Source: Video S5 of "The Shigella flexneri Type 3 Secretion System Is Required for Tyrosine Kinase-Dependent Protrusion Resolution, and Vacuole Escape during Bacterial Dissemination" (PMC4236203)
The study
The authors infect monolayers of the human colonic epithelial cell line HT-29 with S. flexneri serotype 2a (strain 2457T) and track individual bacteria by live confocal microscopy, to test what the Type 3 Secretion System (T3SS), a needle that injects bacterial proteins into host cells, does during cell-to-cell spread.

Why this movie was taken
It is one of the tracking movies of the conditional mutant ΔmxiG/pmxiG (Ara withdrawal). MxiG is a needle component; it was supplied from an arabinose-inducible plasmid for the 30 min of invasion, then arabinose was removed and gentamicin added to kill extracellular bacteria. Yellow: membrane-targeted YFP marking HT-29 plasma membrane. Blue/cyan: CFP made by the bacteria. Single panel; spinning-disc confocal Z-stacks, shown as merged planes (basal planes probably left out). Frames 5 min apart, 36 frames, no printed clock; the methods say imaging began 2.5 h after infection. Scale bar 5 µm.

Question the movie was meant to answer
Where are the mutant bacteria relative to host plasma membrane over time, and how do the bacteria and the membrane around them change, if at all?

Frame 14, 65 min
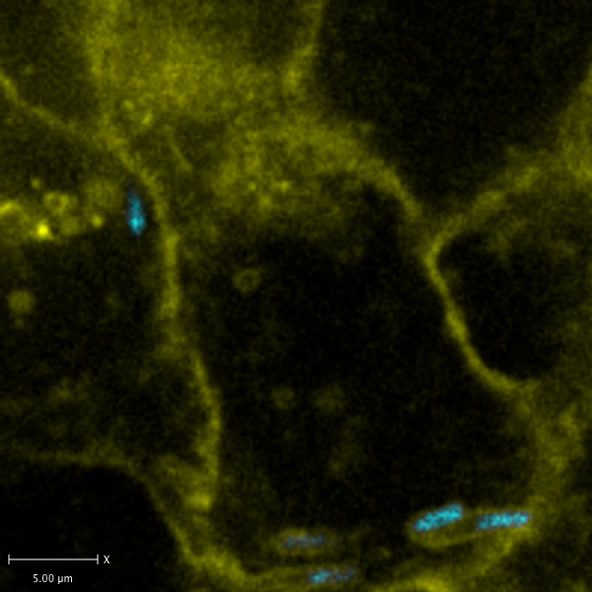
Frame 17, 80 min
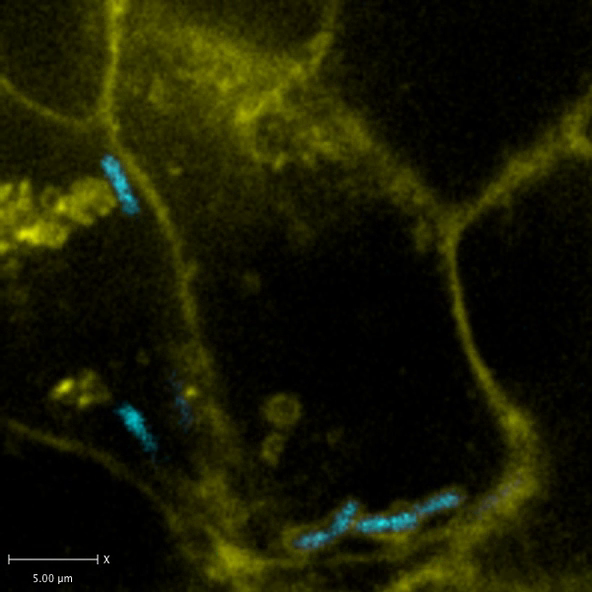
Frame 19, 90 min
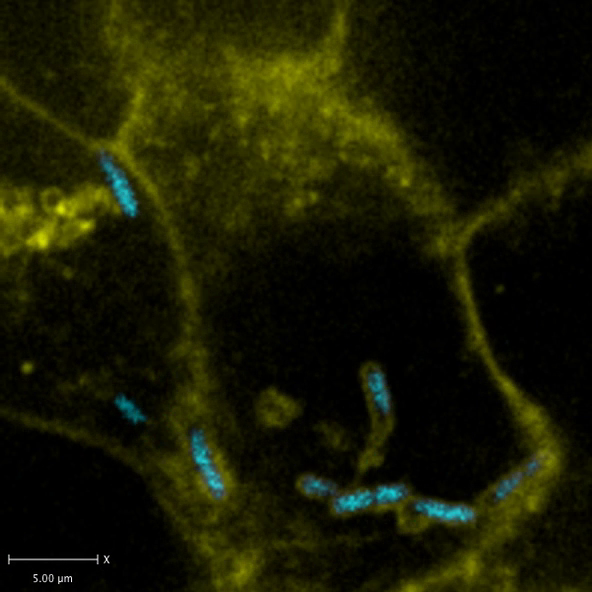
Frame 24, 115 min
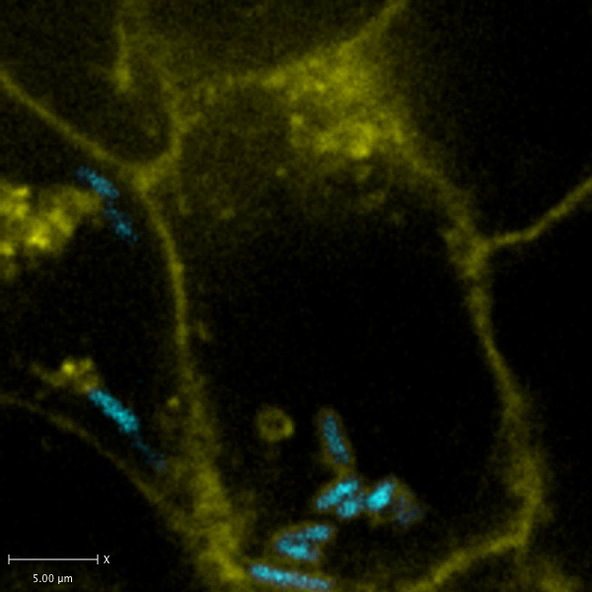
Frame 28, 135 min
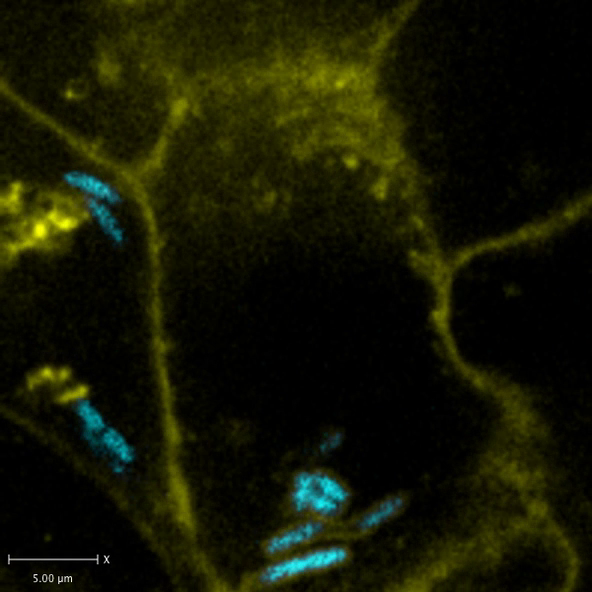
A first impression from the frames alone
An enclosed bacterium launches a secondary tube away from the border, swings, then is reeled in. Seen: a rod rises from the chain at 85 min with several micrometres of YFP-lined, CFP-free tube behind it, swings at 95 min, stands about 8 µm out at 100 min, dims at 105-110 min and is almost back at 115 min. At 95 min the lobed rear of the tube does not visibly meet the chain, yet at 100 min it points to it again. Inference: actin may still assemble on donor cytosol carried in the compartment, giving a new protrusion from inside the recipient. The 95 min gap leaves open that a sealed, motile compartment detached and came back. Branching protrusions are reported for an ipgB1 mutant (PMC8903249), so the branching itself is not new; extension followed by recoil under needle shortage may be.

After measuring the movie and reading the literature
A branch of a bacterial protrusion grows, then retracts
In one movie, one membrane-wrapped Shigella rod was seen at the tip of a thin tube that reached about 8 µm from its cluster inside a neighbouring cell and had shrunk to under 4 µm fifteen minutes later; what drove either step was not tested.

What could not be tested comes first. The movie has no actin channel, one frame per 5 min and merged planes, so neither the force behind this event nor the continuity of the compartment with the donor cell can be shown. The event is one branch of one bacterial cluster in one movie, and none of the four other movies repeats it.

Shigella that spread between epithelial cells push a finger of host membrane into the neighbour. Without a working needle the finger often fails to become a vacuole that the bacterium can leave. Here several needle-depleted rods multiply inside such a compartment.

The reported event is there. From 85 min a YFP-wrapped rod stands off the chain with a CFP-free tube behind it. The path from tip to cluster is 4.3 µm at 85 min, 8.2 at 100 min and 3.6 at 115 min. A tube of fixed length tilting away should halve the rod as well, yet the rod measures 2.56 µm at 100 min and 2.77 µm at 115 min. This assumes one and the same rod, which was too faint to follow at 105-110 min. The 95 min 'gap' holds a faint membrane line, brighter than any of 600 random lines on either side, so detachment and return is not needed.

Two measurements go against the simplest story of one rod driving and then stalling. The right-hand branch of the same cluster shortens over the same interval, from about 5.6 µm at 100 min to 2.1 µm at 120 min, and both tips dim together, which suggests a shared cause. The net advance, about 0.01 µm/s, is about a tenth of this strain's cytosolic speed, although slow sampling would hide short runs. Actin-based motility remains the best reading at about 0.65, on outside evidence; host-driven pulling or cluster rearrangement is not excluded.

Much is already in print. The source paper presents this movie as its example of 'large branching protrusions', 5 of 23 failed vacuoles and none with wild type. The nearest paper, on ipgB1, says that bacteria 'divide and resume ABM in VLPs' to give branching, which is the first reader's mechanism. Collapse of failed protrusions is shown for wild type and mutant, and retraction of tethered compartments elsewhere. What remains is one timed example of a secondary branch growing and shortening back to its own cluster. Fast 3D imaging of actin with membrane, and bleaching of the neck, would settle its cause.

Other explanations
1) Host-driven pulling or release, or rearrangement of the whole cluster, instead of bacterial actin: not excluded, and favoured by the joint shortening of two branches and the slow net advance. About 0.2.
2) Constant-length tube tilting out of the planes: the rod keeps its length at 115 min. Against my rejection: both tips dim together at 105-110 min, so a shift in depth did happen then, and the rod could not be followed through those two frames. About 0.08 as the whole explanation.
3) Detached motile compartment that came back: a neck at 90 and 100 min and a faint bridge at 95 min speak against it; the bridge is weak, in a projection. About 0.05.
4) Display or compression artefact: seven successive frames show the same structure. About 0.01.

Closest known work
Nearest: PMC8903249 (opened). The ipgB1 mutant divides and resumes actin-based motility in vacuole-like protrusions, giving branching in about 25% of bacteria and none in wild type. Same cell line, same branching, same proposed mechanism; different mutant. The passages read do not mention recoil of a branch, but its S2 Movie (2 min frames) could not be viewed and may show it.
PMC4236203 (source, opened): branching reported for this very movie; recoil only for primary protrusions.
PMC12165337 (opened): tethered vacuole-like protrusions retract to the primary cell under PIK3C3 inhibition; single compartments, back to the donor cell.
PMC8853559 (opened): ipgD-mutant primary protrusions, with normal ARP2/3 recruitment, collapse back.
PMC12421892 (opened): Listeria protrusion and vacuole dynamics; no branch recoil in the passages read.
Left as new: one timed example of a secondary branch growing and then shortening back to its own cluster.

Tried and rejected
Tilt as the full explanation. A true gap at 95 min. Duplicates and drift. Failed measurements, not used: the tip-rod length at 105 min (it picked a cluster rod) and 110 min (a fragment); the highest threshold at 105-110 min, and right-branch tips at 105-110 min, in a check. My first report treated the later and right-hand branches as simple support; a check shows that the right-hand one shortens together with the main one, which weakens the single-rod account. Seven searches returned no title or opening on recoil of a secondary branch; titles and abstracts only, so weak evidence of absence.

